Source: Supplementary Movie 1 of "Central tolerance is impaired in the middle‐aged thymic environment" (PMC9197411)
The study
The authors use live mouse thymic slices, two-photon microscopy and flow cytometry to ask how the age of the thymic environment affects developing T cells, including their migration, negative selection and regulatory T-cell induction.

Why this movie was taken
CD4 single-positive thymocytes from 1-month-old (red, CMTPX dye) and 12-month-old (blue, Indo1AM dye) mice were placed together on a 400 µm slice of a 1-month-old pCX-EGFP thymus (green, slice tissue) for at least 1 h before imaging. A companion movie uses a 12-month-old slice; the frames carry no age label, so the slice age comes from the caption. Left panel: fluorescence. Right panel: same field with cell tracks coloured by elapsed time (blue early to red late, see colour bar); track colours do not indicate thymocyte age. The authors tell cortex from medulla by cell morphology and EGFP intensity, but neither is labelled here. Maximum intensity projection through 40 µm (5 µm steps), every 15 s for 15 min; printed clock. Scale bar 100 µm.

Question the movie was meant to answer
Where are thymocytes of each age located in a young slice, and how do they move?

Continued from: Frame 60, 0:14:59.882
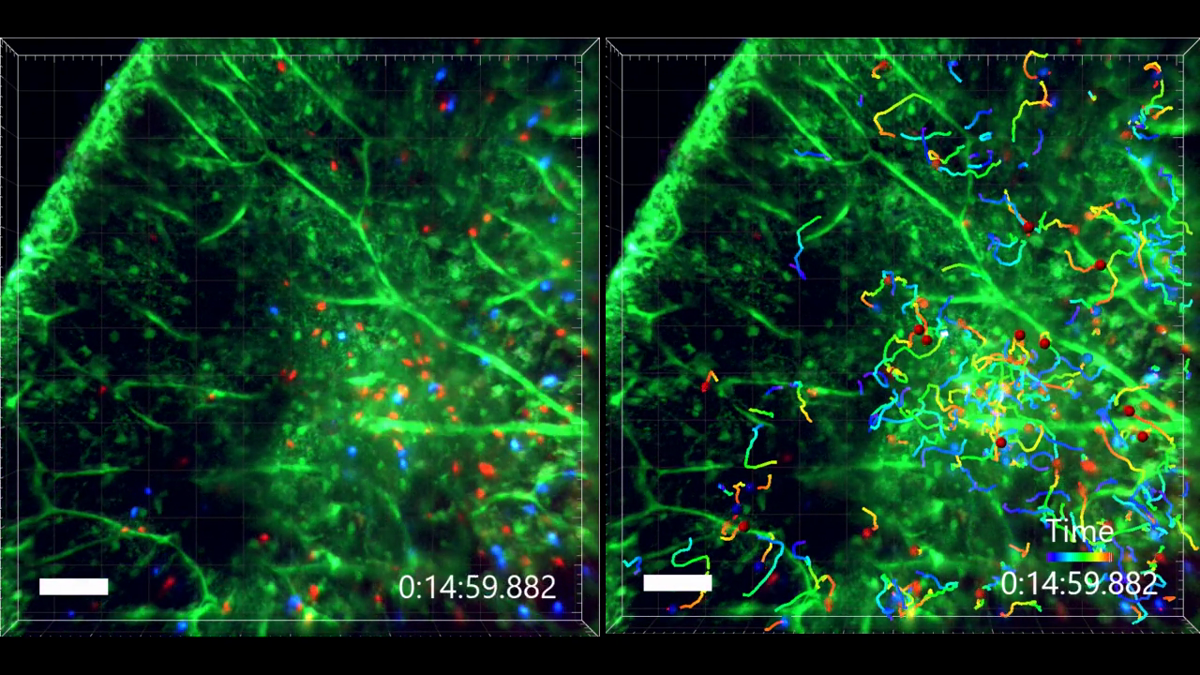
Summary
CD4 single-positive thymocytes normally use CCR4 and then CCR7 to reach and stay in the medulla, where they crawl among epithelial and dendritic cells testing self-antigens [PMC10325719]. Here thymocytes of both ages had already spread unevenly before imaging: at 0:00 they were sparse beneath the capsule, probably in cortex, and crowded in the EGFP-bright interior, probably medulla. That pattern persisted to 14:59, so the movie records mainly behaviour within zones rather than original entry.

Within the interior the cells did redistribute. The young CMTPX column near the thick strand scattered, and young cells at the border of the bright zone rose from about five at 0:00 to about fifteen by 6:00. Below the strand they thinned from about twenty to ten by the end, though changes of depth could contribute. A dense Indo1AM group from the old donor dispersed between 1:34 and 5:46. Cells moved in stop-and-go fashion without a common direction. An Indo1AM cell crossed the thick strand by 3:40, and another travelled about 50 µm between 7:52 and 9:58; young cells made similar trips. A mixed-age group held together at an EGFP-bright, irregular cell until about 9:00. The EGFP strands shifted by less than about 4 µm, so these displacements are migration.

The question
The movie answers partly. Roughly four in five or more thymocytes of each age lie in the crowded, probably medullary interior of the young slice, with few in the outer zone, from 0:00 to 14:59. Both migrate by winding, interrupted paths; rough in-plane tracking gives medians of about 13 µm/min for both ages in the interior, close to the 12–16 µm/min reported after positive selection [PMC4528182]. Older cells therefore remain able to move in young tissue, the briskest at about 40 µm/min near the end.

No clear age difference in speed appears here, but one slice, projection and uncertain tracking in crowds cannot establish equality. Medullary entry by age is not answered: input ratios are unknown, the zones are unlabelled and the displayed tracks do not identify age. Outer-zone EGFP dims by about two thirds, so counts there are less secure. One slice cannot show the effect of environmental age.

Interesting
1. Two Indo1AM cells stay beside an EGFP-bright, irregular cell from 0:00 until about 9:00, and a young cell joins them from about 3:40. It could be a presenting cell serving both ages, or a shared tight space. Confidence is high for the association and low for its cause. Label dendritic cells and medullary epithelium, image calcium in both donors, and block MHC class II.

2. The large CMTPX cell, about 20 µm across, remains round and nearly fixed until about 13:00, then elongates and creeps about 10 µm by 14:59. A blast resting on a presenting cell, a clump or a dye-carrying phagocyte could look like this; its late shape change makes death less likely. Confidence is high for the behaviour and low for its identity. Image at higher resolution with a viability dye, T-cell and phagocyte markers, and calcium.

3. Outer-zone cells move as well as interior ones, and one young cell runs about 70 µm parallel to the capsule between 5:46 and 7:52. Taken together, however, they go along the capsule about as often as across it, so capsule guidance is not supported. They may be semi-mature cells that respond weakly to CCR7 ligands. Confidence is moderate for the motion and low for the cause. Sort CD4 cells by maturity, stain CCR7 and CCR4 by zone, and compare track angles in receptor-deficient cells.

